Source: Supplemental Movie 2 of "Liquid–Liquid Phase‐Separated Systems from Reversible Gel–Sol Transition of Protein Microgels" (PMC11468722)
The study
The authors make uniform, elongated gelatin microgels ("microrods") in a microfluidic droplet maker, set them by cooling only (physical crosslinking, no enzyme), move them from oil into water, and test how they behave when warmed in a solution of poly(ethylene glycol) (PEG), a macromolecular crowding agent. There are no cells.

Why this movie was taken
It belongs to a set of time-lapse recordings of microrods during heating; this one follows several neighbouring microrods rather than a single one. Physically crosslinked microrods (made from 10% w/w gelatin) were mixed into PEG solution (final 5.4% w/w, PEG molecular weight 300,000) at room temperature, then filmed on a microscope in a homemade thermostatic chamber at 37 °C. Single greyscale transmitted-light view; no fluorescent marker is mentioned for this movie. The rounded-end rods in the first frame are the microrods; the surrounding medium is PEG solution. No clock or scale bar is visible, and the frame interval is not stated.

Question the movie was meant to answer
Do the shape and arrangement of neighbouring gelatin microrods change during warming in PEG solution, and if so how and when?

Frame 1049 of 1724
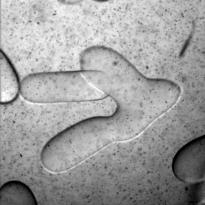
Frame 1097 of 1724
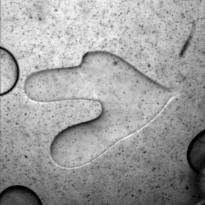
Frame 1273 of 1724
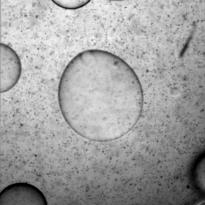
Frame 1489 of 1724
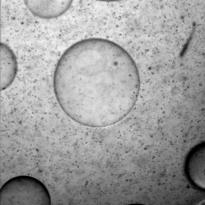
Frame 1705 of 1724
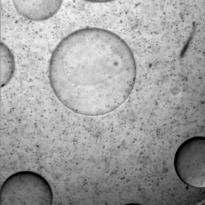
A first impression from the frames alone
A retracting end sharpens into a point, draws a tail and leaves a lasting residue inside the rod's old footprint. Seen: the rounded end first retreats, then becomes a point while its flanks draw in. A thin tail is present around 1131 and has detached by 1180, leaving a small ring-like mark that stays put to the end. The mark lies inside the area the rod's end had covered, not at its original extreme tip. The other pinned site (the peak near the upper rod's far end) also lies inside that rod's former footprint. Established: interfacial tension alone should blunt a free liquid tip. Inference: gelatin stuck to the chamber beneath rods that rested there as gels, and melting exposed these anchors.

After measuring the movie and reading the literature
Melting gelatin drop leaves a bead stuck behind
As four melted gelatin rods pull together into one round drop, the end of one rod is drawn into a thin tail that snaps and leaves a small bead, about a tenth of the drop's width, apparently stuck to the chamber floor.

What cannot be settled here comes first. There is no gelatin label, side view or treated floor, so what the bead is made of, what holds it and when it stuck are inferences. The claim is also small: one tail and one bead, at 1 of 4 outer ends in one movie, and in 0 of 2 other movies.

Interfacial tension should blunt the free ends of melting rods. In the merging cluster two ends, the left and lower-left, stay round. The right-hand end does not. It retreats from about frame 985, becomes a point by 1072-1081, and trails a tail about 20 px long by 1132. The tail breaks between 1138 and 1141. The piece rounds to 8-10 px, roughly 100 µm by my estimated scale, and stays within 1 px to the end. The first reader's observation therefore holds, with the break about 40 frames earlier.

The bead's shape stands out from background after the break and not before. Its staying still does not: many background patches, with specks fixed in the field, match as well. The case for a real bead rests on seeing it form from the tail. Its shading resembles the gelatin edges, so gelatin is likely but unproven.

The upper rod gives a weaker second snag. Its peak holds within 1 px only at 1135-1165, then drifts. A ring later appears near that place and widens inside the drop. I read it as floor contact spreading, which would mean wetting continues after melting.

Did the rods stick while still gels? The right rod was motionless from about 200, the upper within 2 px from 500, and the two others still moved then. But the lower-left was as still as the upper by 650 and shows no tail. Two rods against two cannot decide this, and contact made during melting is as likely.

Movie 1's rod retracts with both ends round by eye; my numerical check was valid at only one end. Movie 3 starts too late.

The paper prints the pointed stage in Fig 2c(ii) without comment; I found no discussion of pinning or residue in the text or supplement, nor a tail in Figs S1 and S2. Pinning of condensates on glass is known to bias fusion measurements (PMC10586374), and stretching, rupturing bridges are described for pillared surfaces (PMC4323644). This is an ordinary phenomenon in a new setting. Labelled gelatin, passivated floors and varied resting times would test the cause.

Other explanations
1. Contact made at or after melting, by rupture of the PEG film at a chance or dirty spot: about 40%, equal to gel-stage sticking. For: the ring keeps growing long after melting. Against: the right rod had been motionless long before.
2. Pre-existing debris or a scratch as the anchor: about 15%. For: the field is full of fixed specks. Against: no signal above null at (175,91) before 1030; a tiny or transparent defect would be missed.
3. Incompletely melted gel at that end: about 10%. Against: smooth thinning and rounding within about 30 frames.
4. Pull by flow or a neighbouring drop: under 5%. The bead stays while particles and drops move.
5. Bead is chance clustering of specks: under 5%. For: persistence and the late dipole are shared by specks. Against: it is seen forming from the tail.
6. Compression or focus artefact: under 3%.

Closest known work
Nearest opened: PMC10586374 (passages). Protein condensates have ultralow tension, wet bare glass at about 30 degrees, and pinning underestimates tension from fusion; a PEGDA hydrogel prevents it. Same: pinned condensates on an untreated surface. Left as new: a tail and stranded bead during in-place melting of a rod.
PMC4323644 (opened, passages): receding lines on pillars stretch and snap; it cites a hypothesis of bridge rupture leaving sessile droplets. Same mechanics; different system (water in air).
PMC11468722 (source, opened): same event, uncommented.
PMC9965763, PMC11919390, PMC6209272 (abstract openings only): condensate adhesion and wetting, gelatin-PEG phase separation.

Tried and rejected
- Automatic tip angle: failed in 14 of 16 frames.
- Anchor before melting: nothing above background.
- Persistence as proof of a special object: rejected, 0-34% of background patches do as well between 1200 and 1700, and 73% at 1141.
- Midline position as proof of a cylinder's contact line: off-axis probability 0.15-0.36 by chance; cap-centre closeness 0.03-0.05 per site but post hoc.
- Upper peak as a lasting pin: holds within 1 px only at 1135-1165.
- Beads at other vacated ends: left 15.8/9.6, lower-left 10.1/19.7, lower-right neighbour about 8; null 95% 18.0, maximum 24.6. The lower-left late value passes the 95% level but no bead is visible there and the drop of the neighbour is close.
- Movie 1 upper end: numerical test invalid (drop rim overlap), so only the visual check counts.

